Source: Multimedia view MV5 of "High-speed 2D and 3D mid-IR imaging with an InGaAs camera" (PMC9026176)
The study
The authors build a mid-infrared (MIR) imaging system in which an MIR pulse and a 1900 nm gate pulse overlap on an InGaAs camera chip and are detected together by non-degenerate two-photon absorption. They test it on printed films, mixing liquids, coins and a live insect.

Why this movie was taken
It is one of the examples of real-time recording of moving targets. It shows a live Tetramorium caespitum (pavement ant), with no label or stain, at 4250 nm (about 2350 cm-1). It is a single panel in one orange false colour; brighter means more MIR signal at the camera, and the bright area is the illuminated field. Recorded at 30 fps with 1 ms exposure per frame; 81 frames, no printed clock. No scale bar; the paper gives 1:1 imaging, 12 µm camera pixels and about 100 µm resolution, but whether the movie was rescaled or slowed is not stated.

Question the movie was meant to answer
Can a live, moving ant be followed in real time in the mid-infrared, and how do its different body parts appear at this wavelength?

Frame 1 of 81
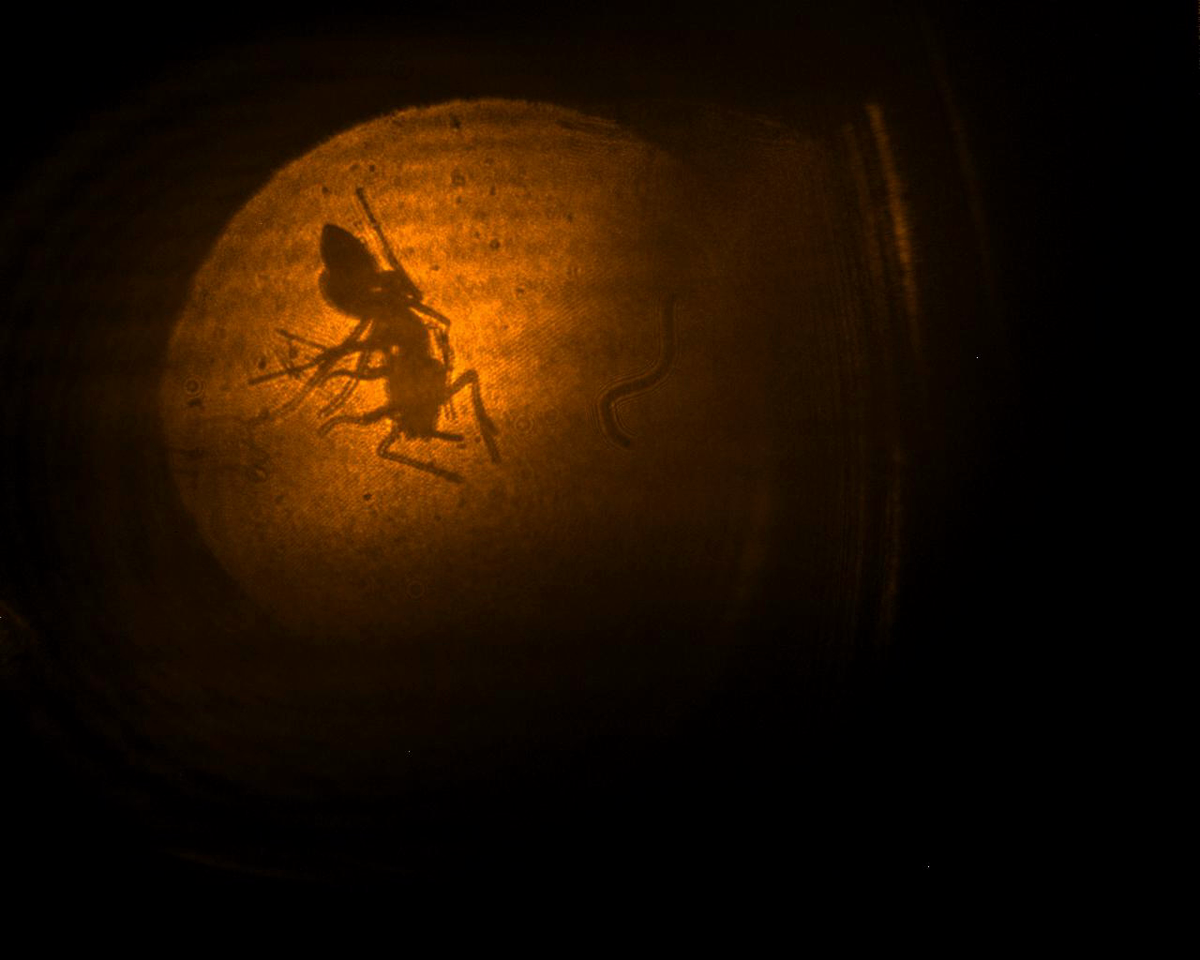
The system is a live worker-type pavement ant, seen by the mid-infrared light its body fails to pass on. An ant has a head with elbowed antennae, a mesosoma packed with leg and neck muscle, a narrow two-segmented waist, and a gaster holding crop, gut, fat body and glands. The brain and ventral nerve cord drive six jointed legs, and tracheae deliver the oxygen. Near 2350 cm-1, chitin and protein have few strong bands, but water still absorbs over roughly tens of micrometres, so fluid-filled tissue should block light and thin appendages should pass more. Carbon dioxide also absorbs here, though no breath plume is visible. The movie tests whether limb movements can be followed while these differences remain readable.

At this moment the ant has legs out on both flanks. Several limbs and the gaster tip come as matching pairs, all displaced the same way, so each part is probably imaged twice (directly and by reflection or shadow), and the crowd of legs on one flank overstates their number. The gaster, probably the tapered mass at the far end from the squarish, bristly head, is darkest, with about a third of the surrounding signal; head and mesosoma keep about two fifths. Several legs look paler, consistent with shorter absorbing paths, although overlap and edge scattering also matter. Elbowed appendages beside the head are probably antennae. One frame cannot show movement.

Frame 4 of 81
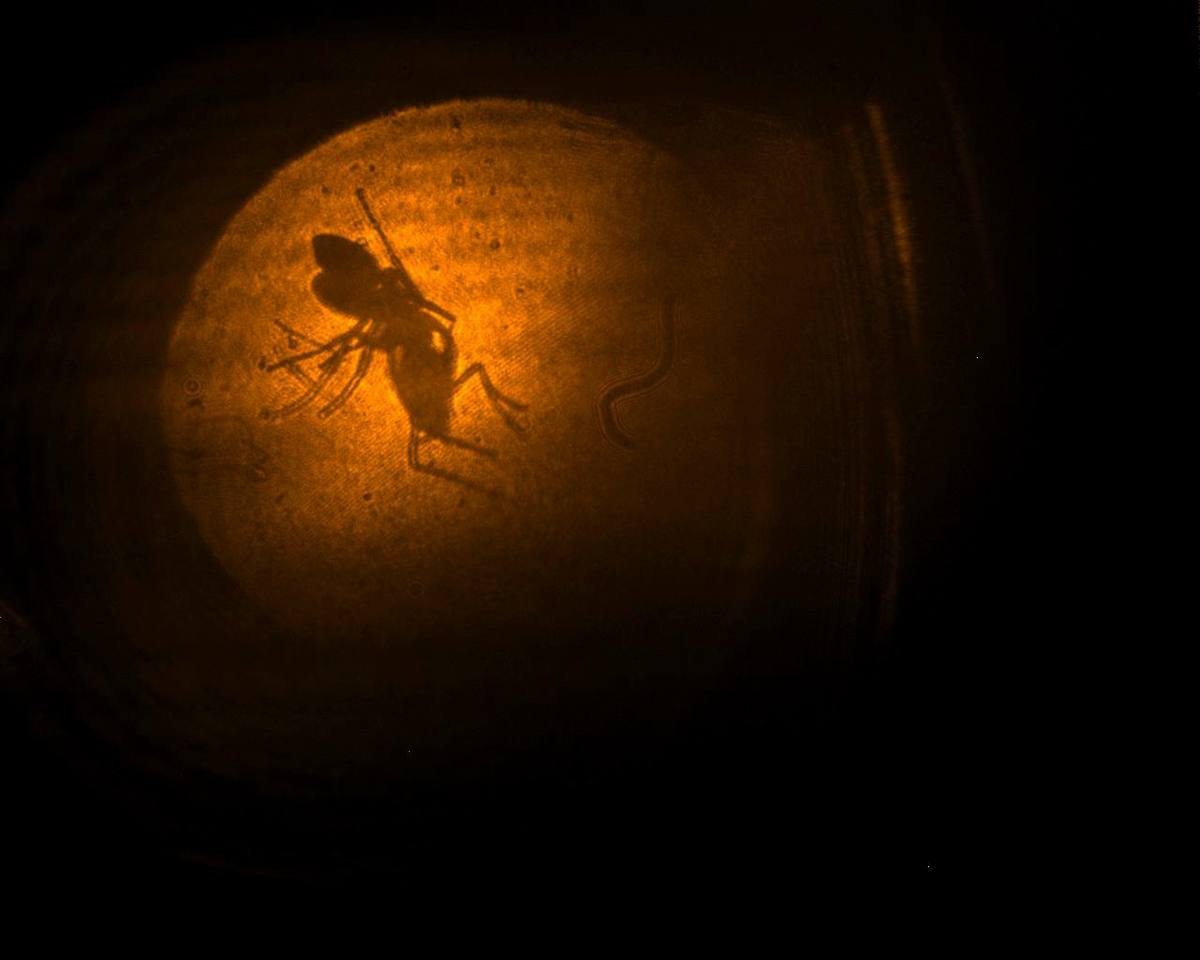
The ant draws a foreleg in toward its mouth while the trunk barely turns. On the crowded flank a limb beside the head straightens, then shows only a hooked tip, and finally disappears behind the head, each within single frame intervals. This is probably a foreleg on its way to the mouthparts, which ants use to clean the antenna-cleaning device that each foreleg carries [PMC4632583]; contact with the mouth is hidden, and a search for a foothold remains possible. The hook appears twice with the same displacement, so it is one limb with its second image rather than two legs.

The trunk rotates by only about 7° around a nearly stationary middle in three intervals (about 0.1 s if playback is real time). The long straight leg beside the gaster, probably a hind leg, keeps its tip in place, as does a foot on the crowded flank, so the ant is braced. No alternating-tripod step is visible, and the elbowed antennae largely travel with the head.

The gaster's notch deepens as its two lobes part. They are displaced in the same direction as the paired limbs, which suggests one gaster seen twice after a small roll or change of height, although curling is not excluded.

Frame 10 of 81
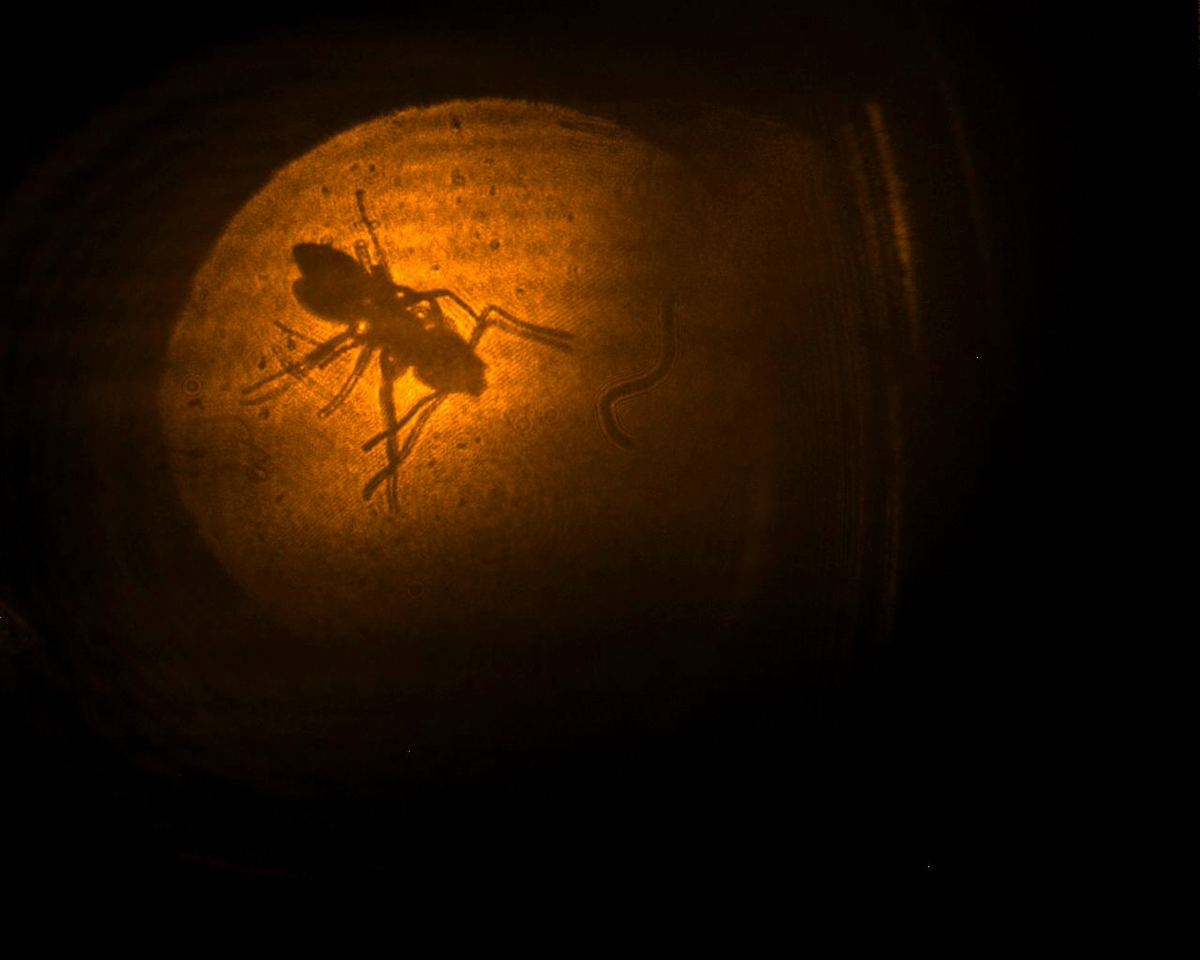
The ant begins to clean an antenna. The foreleg that was hidden behind the head reaches out fully within one frame interval and plants its foot, while the antenna on the same side swings back and comes to lie across it. The trunk then turns its head end away from that foreleg by about 20°, mostly in the last three of six intervals (about 0.2 s in all if real time). The antenna straightens across the foreleg as this happens and the piece projecting beyond the contact becomes shorter. Ants clamp an antenna between a spur and a notch at the tibia-tarsus joint of the foreleg on the same side and pull it through [PMC4632583]; the clamp itself is not resolved here, but the crossing fits that act. Scape and neck muscles probably pull, helped by the trunk turn.

The long leg beside the gaster and a middle foot on the crowded flank do not move although their joint angles change, so claws or adhesive pads probably anchor the body. The other antenna stays out on the far side of the head.

The two gaster lobes remain parted in the same direction while the trunk turns beneath them. A curl would turn with the body, so this favours one gaster imaged twice.

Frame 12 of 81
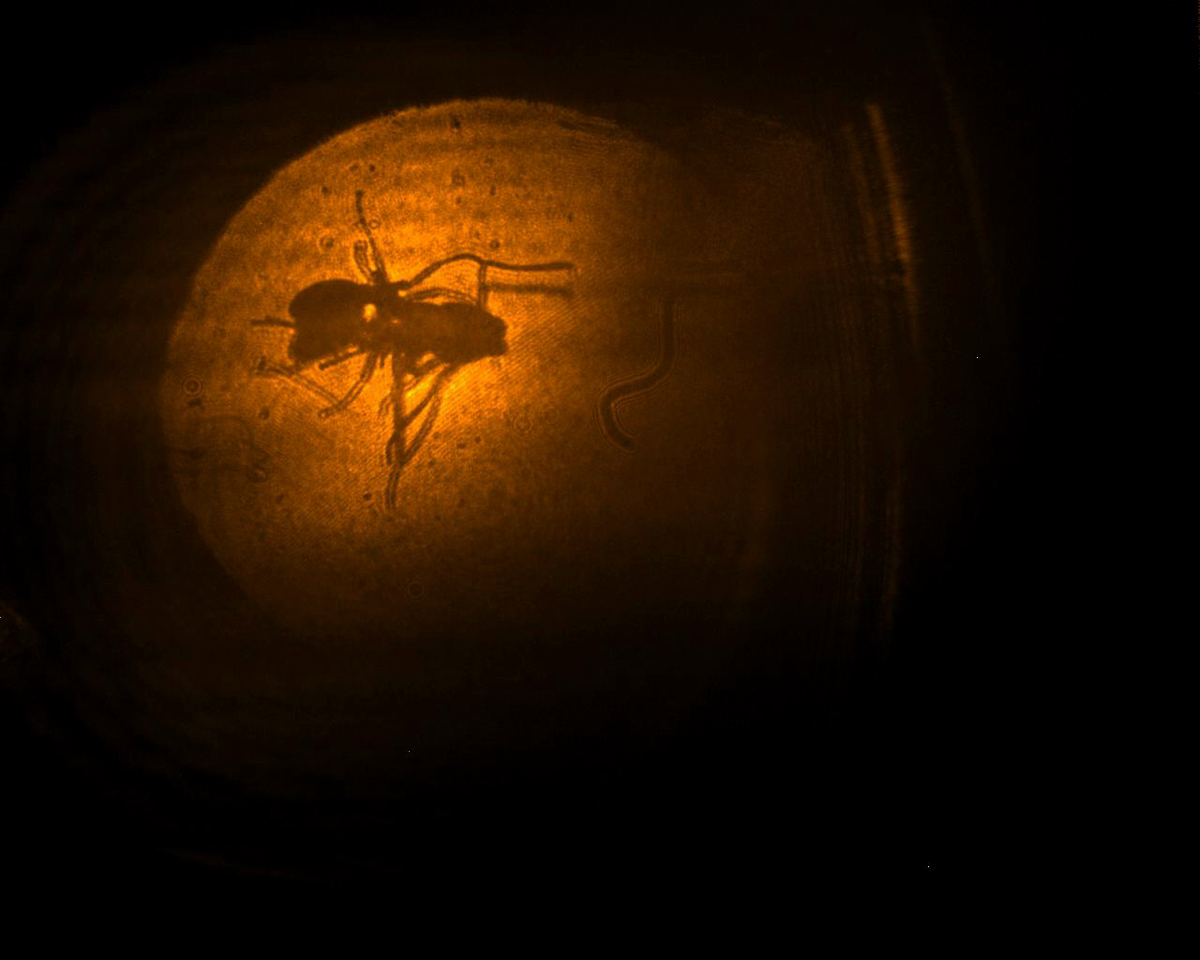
The ant pulls its antenna through by wrenching the trunk round by roughly 30° in two frame intervals (about 0.07 s if real time), the head end swinging away from the planted foreleg and the gaster the other way. The foreleg's foot stays put while the contact slides toward the antenna's tip: the free end beyond it shrinks to a stub after one interval and is almost gone after the next. The turn therefore probably supplies part of the force of the cleaning stroke, with claws or adhesive pads on the foreleg, the long hind leg beside the gaster and a middle leg on the crowded flank resisting slip.

On the long leg's flank, another leg looks shortened after one interval and stretched forward after the next, where it overlaps the elbow of the other antenna. This fits a quick lift and reach, perhaps a middle leg seeking a new hold.

The gaster sweeps across a hind leg of the crowded flank, leaving only its end visible beyond the dark tissue, so overlap as well as doubling now shapes its outline.

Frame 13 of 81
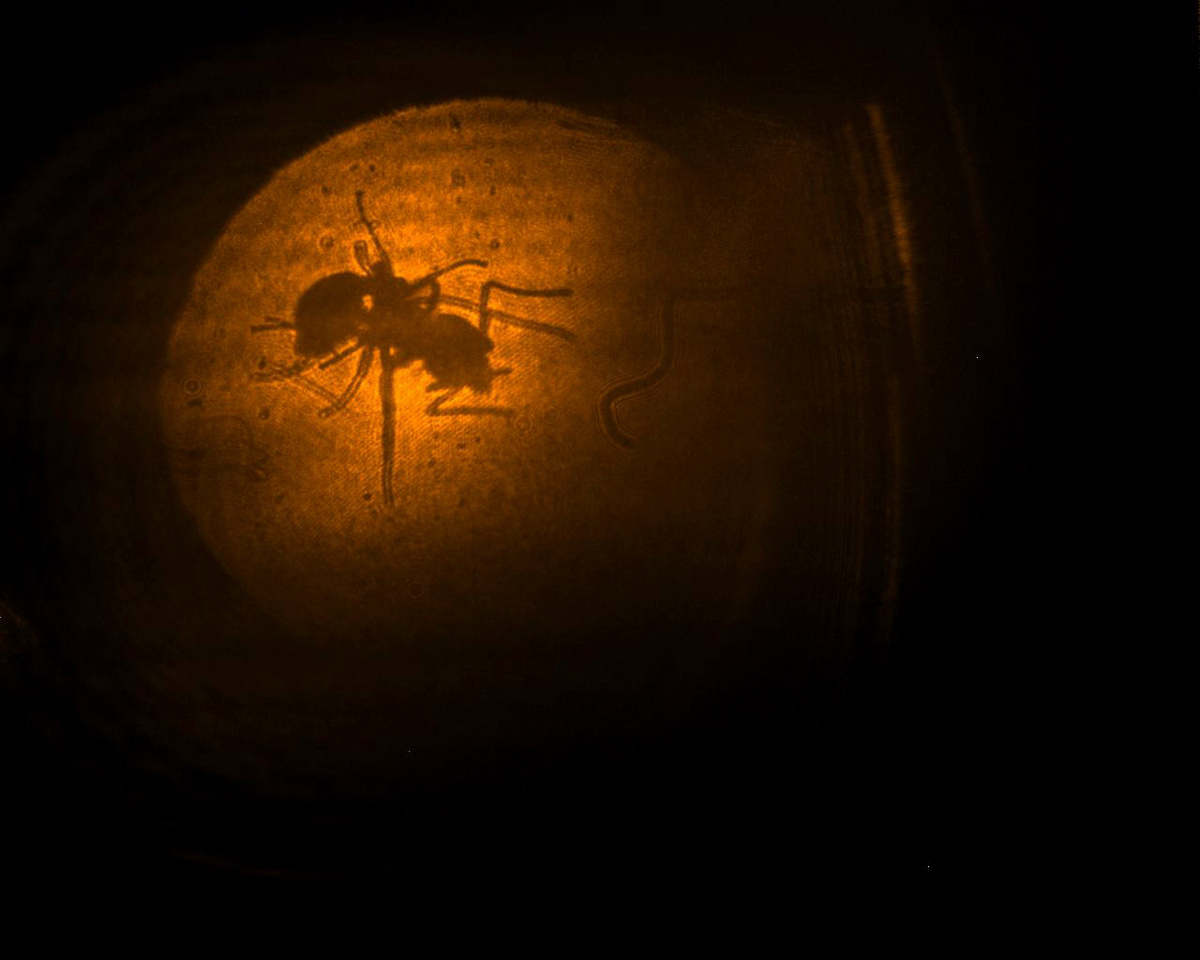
The ant releases its antenna and bends its body where earlier it swung it like a beam. In one frame interval (about 0.03 s if real time) the antenna that lay across the planted foreleg leaves it and appears sharply elbowed beside the head, as expected when its tip slips out of the cleaner and scape muscles bring it forward. The foreleg is left standing straight with its foot in the same place.

The head and mesosoma dip by roughly 25-30° toward this foreleg's flank, while the gaster shifts only slightly. The bright gap beside the waist persists, so the narrow petiole is probably the main hinge. A clearer constriction between mesosoma and head suggests that the neck flexes too. Mesosomal muscles probably drive both joints, though body roll could exaggerate the bend.

The long hind leg beside the gaster and a middle foot on the foreleg's flank keep their tips in place. On the far flank a middle leg lifts with its end curled, still without a hold, and the other antenna's two images part widely. Planted feet show the widest parting of all, so that antenna has probably dipped toward the surface.

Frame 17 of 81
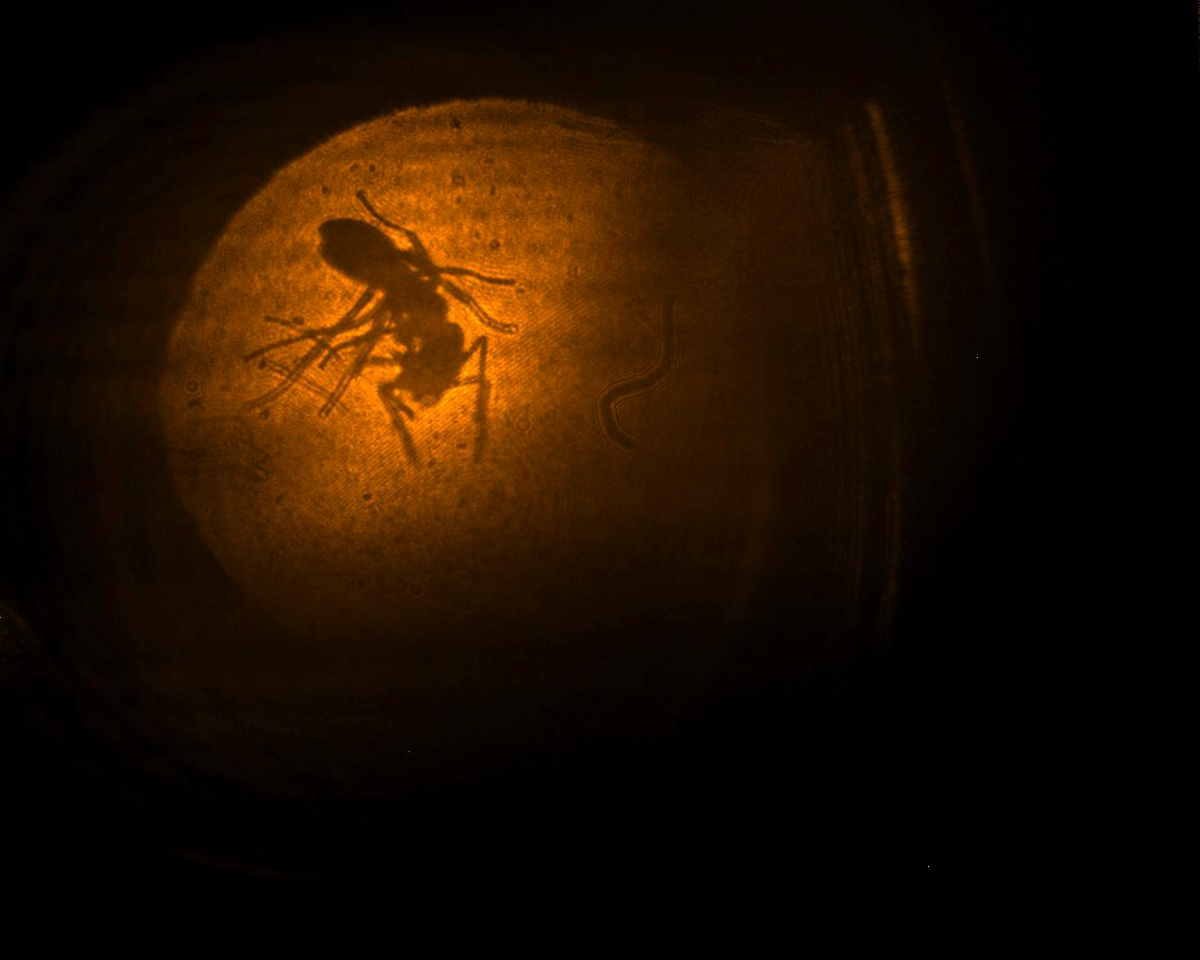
The ant withdraws the foreleg that held the antenna while it keeps turning. This straight foreleg gives up its foothold, its tip drawing toward the body within one interval and disappearing by the next, probably under the head, where ants lick the cleaner. Licking is not visible. The trunk rotates about 40° in the same direction over four intervals (about 0.13 s if real time). The hind foot beside the gaster and the middle foot on the crowded flank hold their places, while the middle leg on the opposite flank reaches outward and then stays fixed. This fits swing and attachment of that leg, with leg muscles pulling the trunk round the remaining grips.

The gaster swings opposite to the head and straightens the earlier bend. Its two lobes part, then close into a longer oval. If the parting is widest at the surface, where the feet stand, the closing suggests that the gaster is being lifted rather than uncurled. By the end the head and mesosoma bend again, so the waist and probably the neck flex.

The released antenna swings from across the head to point ahead, perhaps probing the newly faced direction.

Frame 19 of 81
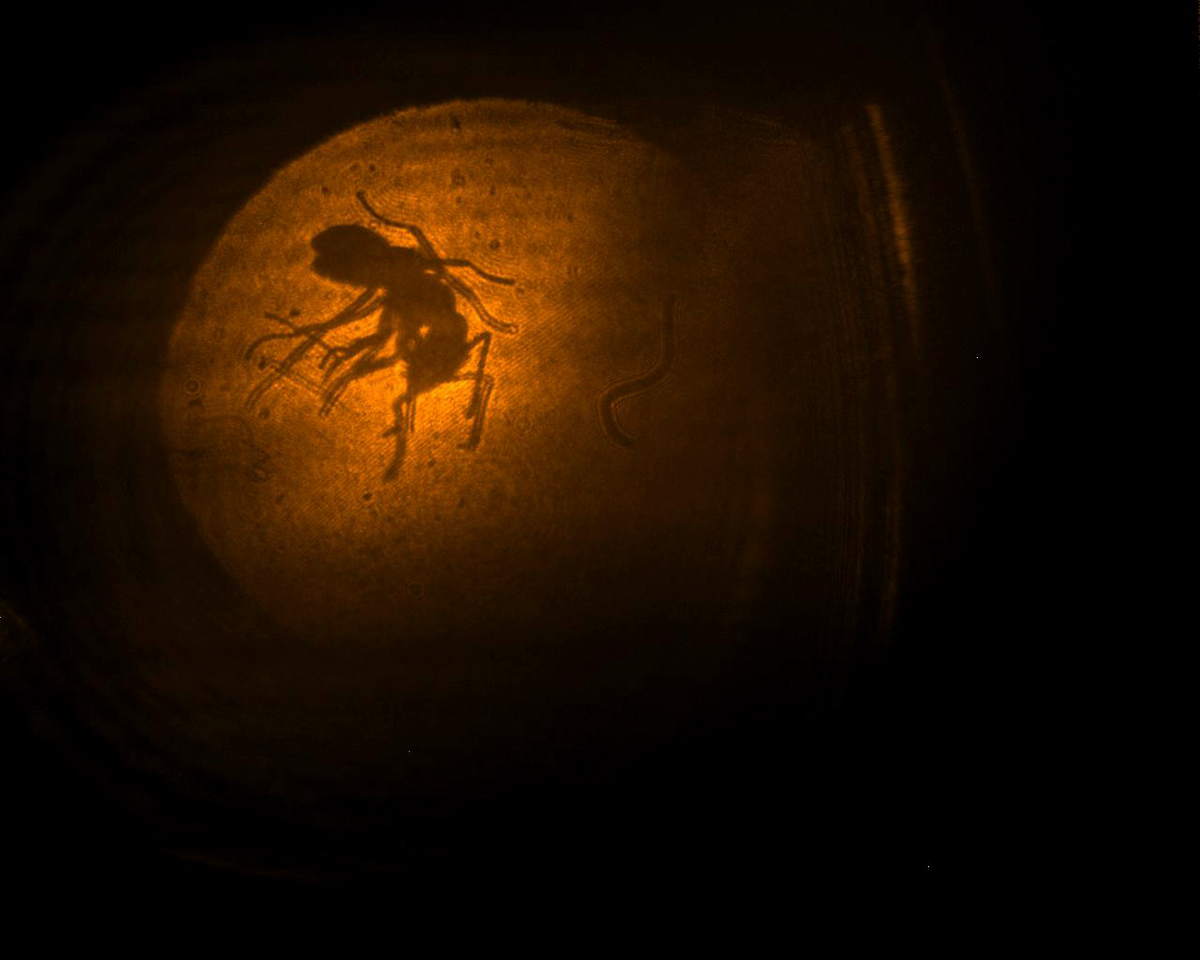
The ant is folding rather than pivoting as one piece. The gaster swings by roughly 20° and the head end shifts toward the same, leg-crowded flank, so the body becomes more C-shaped over two intervals (about 0.07 s if real time). On the opposite flank the hind and middle feet keep their tips in place (the middle foot has a second image that can pass for another leg), as do feet on the crowded flank. The planted hind leg bows, as expected if the trunk moves against held claws or pads. Muscles at the waist and neck are probably flexing both joints together, bringing the mouth closer to the legs of that flank.

The gaster's notch returns as its lobes part slightly. They part along the same line as the doubled limbs, so a second image explains it better than curling.

The antenna on the crowded side swings with the head and ends stretched toward that flank. Beneath the mesosoma another limb blurs and then lies close along the middle leg, probably the foreleg coming back from the head.

